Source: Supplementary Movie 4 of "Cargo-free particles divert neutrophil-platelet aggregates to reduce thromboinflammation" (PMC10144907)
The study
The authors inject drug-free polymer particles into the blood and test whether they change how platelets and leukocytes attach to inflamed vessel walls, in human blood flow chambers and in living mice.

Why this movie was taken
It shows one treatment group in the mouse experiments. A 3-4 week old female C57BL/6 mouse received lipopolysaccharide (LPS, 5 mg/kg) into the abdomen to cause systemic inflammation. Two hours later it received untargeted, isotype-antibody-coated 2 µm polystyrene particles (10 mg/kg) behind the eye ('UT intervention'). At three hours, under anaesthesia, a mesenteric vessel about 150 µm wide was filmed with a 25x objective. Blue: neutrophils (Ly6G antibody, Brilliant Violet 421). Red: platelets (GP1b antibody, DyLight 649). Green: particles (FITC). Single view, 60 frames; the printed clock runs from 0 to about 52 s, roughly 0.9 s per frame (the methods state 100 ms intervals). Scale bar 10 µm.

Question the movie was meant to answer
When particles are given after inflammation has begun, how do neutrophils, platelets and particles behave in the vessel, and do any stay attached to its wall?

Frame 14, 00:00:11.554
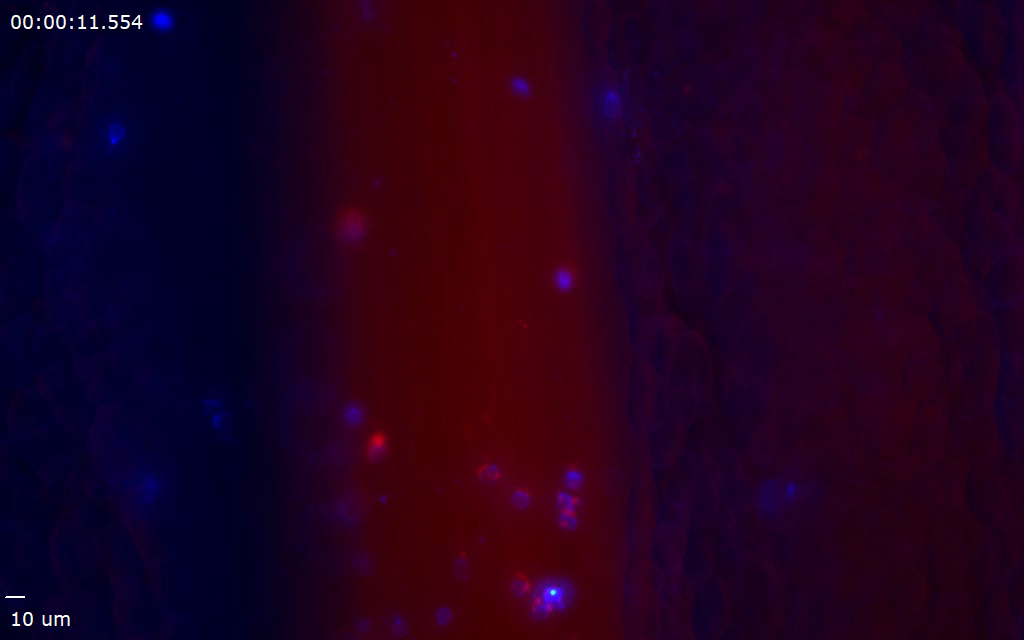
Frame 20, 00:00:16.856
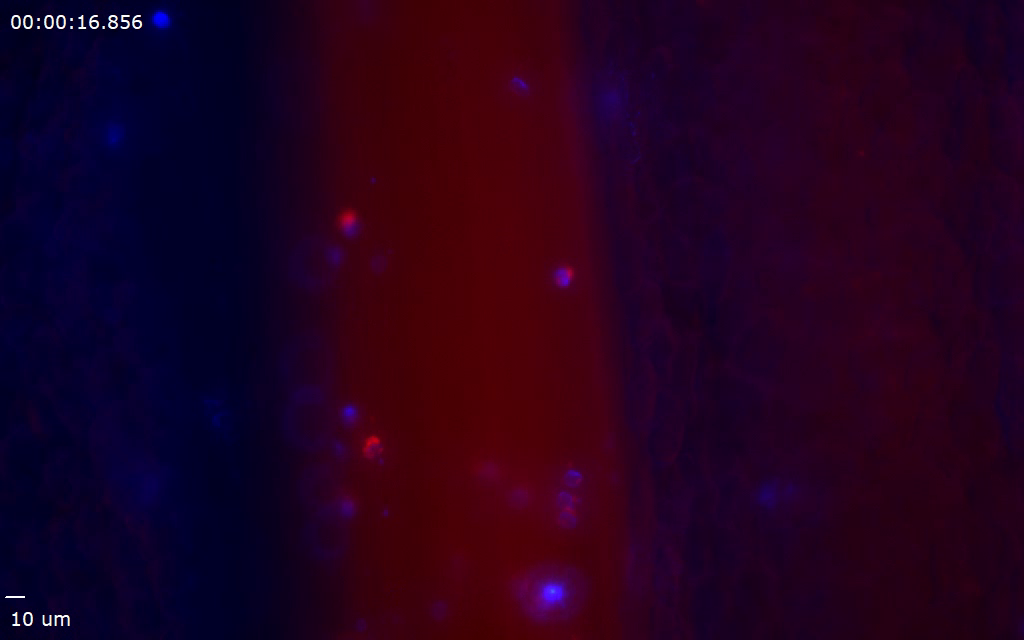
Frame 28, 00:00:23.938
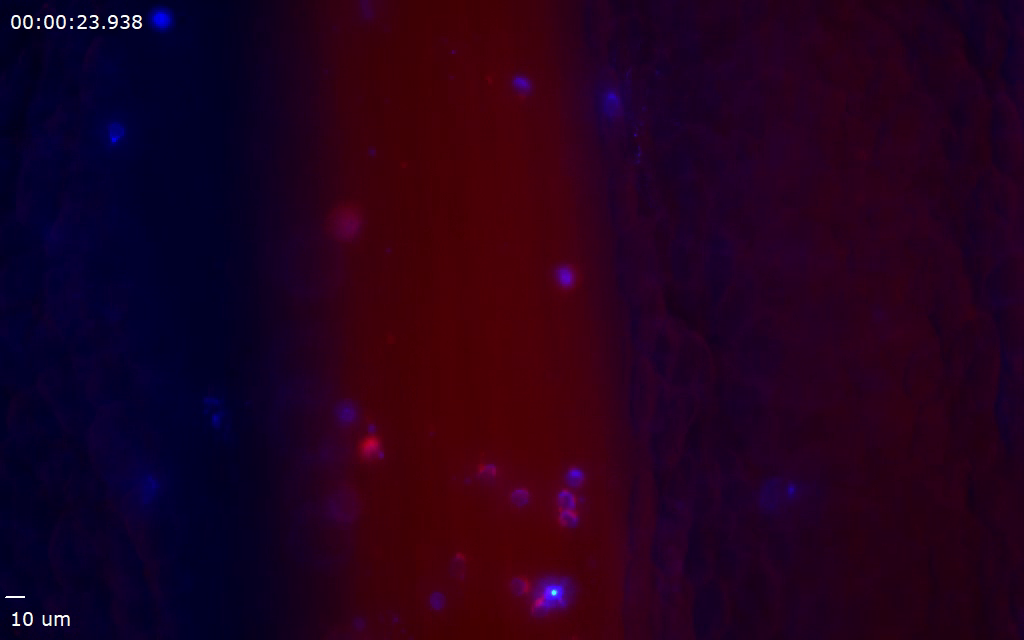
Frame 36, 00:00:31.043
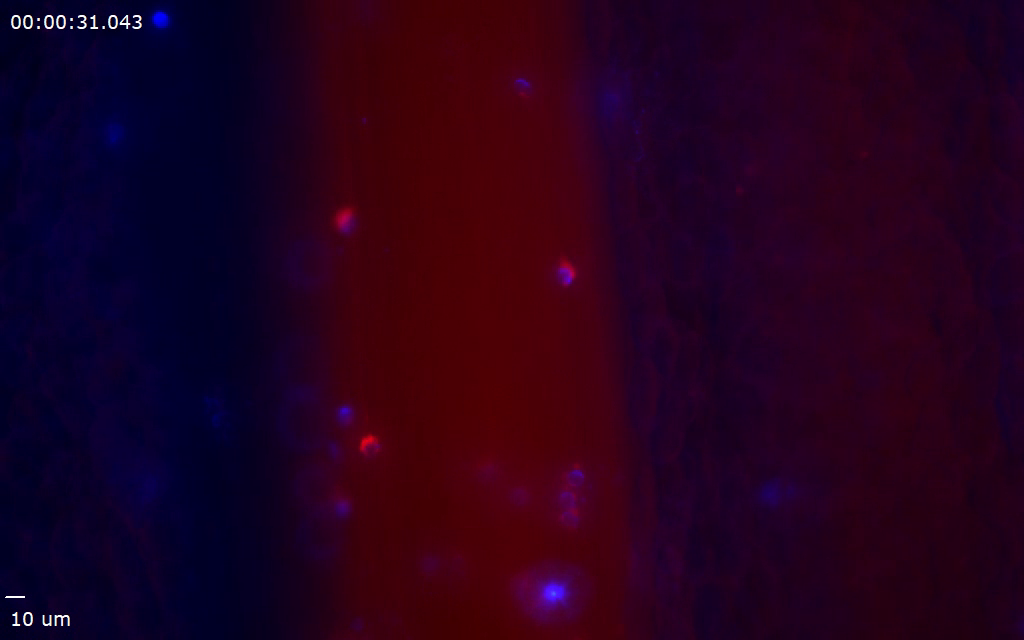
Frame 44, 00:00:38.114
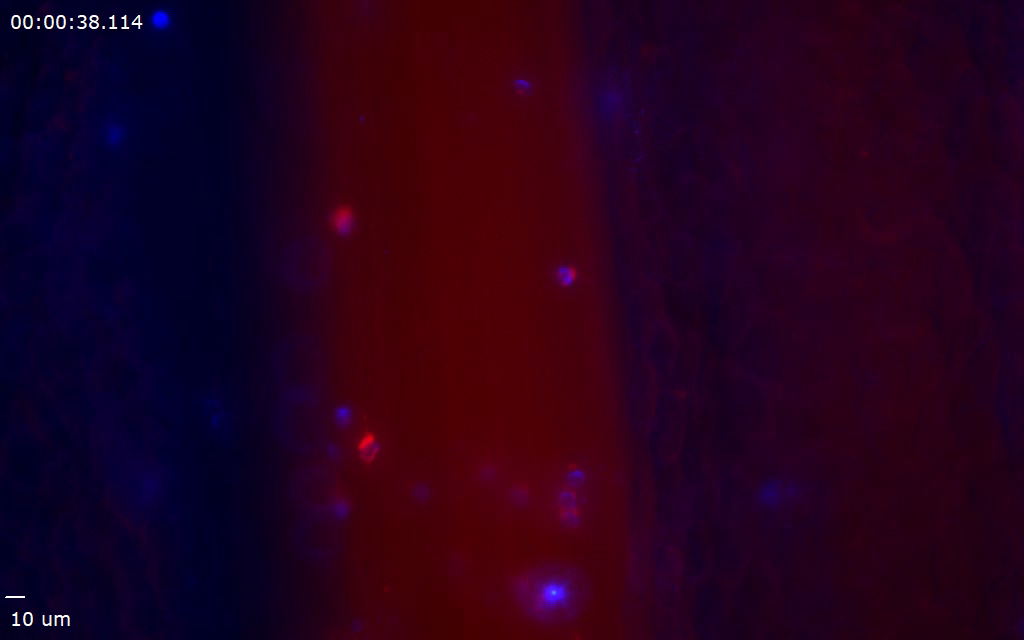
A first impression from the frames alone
A neutrophil arrests for about 10 s, then releases and speeds up in each later interval. Seen: the cell slows, holds from about 14 to 24 s, then moves at about 1-3, 5, 9-10 and 12 µm/s in successive intervals without pausing at cells it passes. Established: the usual order is rolling, slow rolling, then arrest. Inference: the progressive rise fits stepwise loss of tethers, integrin deactivation, L-selectin or PSGL-1 shedding, or rising local shear, more than a single bond failure. Neighbours stay put, so any shear change alone was not enough to release them.

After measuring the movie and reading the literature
One neutrophil creeps, then gradually rolls faster
In one movie, one white blood cell crept along an inflamed mouse vessel at about 1 micrometre per second or less for about 17 seconds, then sped up over roughly 20 seconds to about 11 micrometres per second and stayed there, which looks like a loosening grip on the wall rather than a full stop followed by release.

The tests that matter most for a cause could not be run: blood speed, the depth of the cell, and any marker of integrins, selectins or tethers are not in this file. What follows is one cell in one movie.

Seen. One neutrophil enters at the lower edge at frame 11 and is visible in every frame to 60. The kymograph is unbroken and the printed clock regular, so two cells were not joined. None of 15 stationary objects moves as fast in any of nine time windows.

The cell does not stop. At its slowest it moves 0.3 um/s, above the 0.12 um/s maximum of the stationary objects in that window. It creeps at about 1 um/s or less until about 27 s, speeds up until about 44 s, and then stays near 11 um/s with no further trend. The first reader's 'arrest' and 'each later interval' are therefore too strong. A single release fits badly, but a smooth ramp and three abrupt steps fit equally well; at 0.88 s per frame the movie cannot separate them. Defocus weakens the estimate at frames 24-31, when one stationary object seemed to move almost as fast.

Inferred. The plateau is lower than the about 35 um/s of two blue objects along the left wall, which suits a cell still rolling on the wall after losing some bonds. Detachment is less likely but not excluded. Local wall properties remain a real rival. A later cell crossed the same place several times faster, so location alone does not decide speed; yet it too accelerated there. Flow changes are not favoured because one object stopped and one slowed at other times, but two small objects began moving near frames 27-31. Maximum green on the cell is 4, against 188 on a spot about 55 um away, so no particle is seen on it.

Repeats. The full pattern was verified in 0 of 5 other movies; one Poly-A neutrophil creeps, speeds up briefly and slows again. This is no measure of frequency.

Source and literature. The paper sorts neutrophils into firm and rolling and plots the firm percentage; its Figs 4 and 6 and Supplementary Fig 6 give counts and stills. Tether breaks that make rolling neutrophils jump are the nearest known result. Adhesion that is not sustained is known from Syk mutants and from a peptide drug. What remains new is one untriggered time course. I rate it ordinary rolling variability until more cells are followed at full frame rate.

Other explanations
1) Local differences along the path (ligand density, local shear), about 20%. The projected vessel width falls from about 180 to 144 um between y 550 and 450 then is flat (lower edges noisy); an inferred about 2-fold shear rise cannot alone give more than 10-fold speed, and acceleration continues where width is flat. A later cell at the same place (1 cell, x 447-437, y 628-578, frames 54-60) moved at 3.7 then 6.7 um/s where this cell crept at 0.3-1: place alone does not set speed. That later cell also sped up there, which keeps a local gradient or a later flow rise alive. 2) Flow rise over time, about 8%: not measurable. Against: 1 object sped up at frames 25-31 and stopped by about 33 as this cell accelerated; 1 object slowed in frames 4-18. For: small objects at x 431 and x 467 began moving near frames 27-31. Neighbours staying put does not exclude it. 3) Full detachment, about 5%: the low, level speed speaks against it, depth unknown. 4) Joined cells or stage drift, under 2%: checks. 5) Particle carried by this cell: maximum green on it is 4 in 50 frames against 188 on the particle-bearing spot; a faint or blurred particle is not excluded. Integrin deactivation and L-selectin/PSGL-1 shedding: untested.

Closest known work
Nearest: PMC4928115 (opened by keyword): a rolling mouse neutrophil jumps forward when a load-bearing tether breaks. Same: loss of a bond speeds a rolling cell. Differs: in vitro P-selectin, sub-second, transient. PMC8230032 (opened by keyword): review of the same, in vitro and in vivo. PMC2217554 (opened by keyword): Syk-null leukocytes adhere early under fMLP, then adherent and rolling numbers return to baseline after 5 min or more; shows that adhesion can fail to be sustained, but as population counts in mutants. PMC3818079 (opened by keyword): a peptide makes about 50% of adherent neutrophils detach, mean 3.4 min, in TNF-inflamed venules; drug-induced, counts. PMC6699825 (opened by keyword): proposes integrin deactivation after arrest for migration. What is left: the time course of one untriggered cell in vivo, n = 1.

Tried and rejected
Rejected as explanations: joined tracks, irregular clock, stage drift (0 of 15 stationary objects move like the cell), a single sudden release (BIC 166.6), endless exponential rise (183.8), narrowing alone, visible particle on the cell. Rejected as evidence: single-frame jumps (compression), blur as a depth measure (focus drift), and automatic slow-to-fast or fast-to-slow counts across movies, because most of 6 candidates viewed were linking errors, tiny spots or tissue texture. First version called the observation confirmed and gave the main explanation 75%; both lowered.

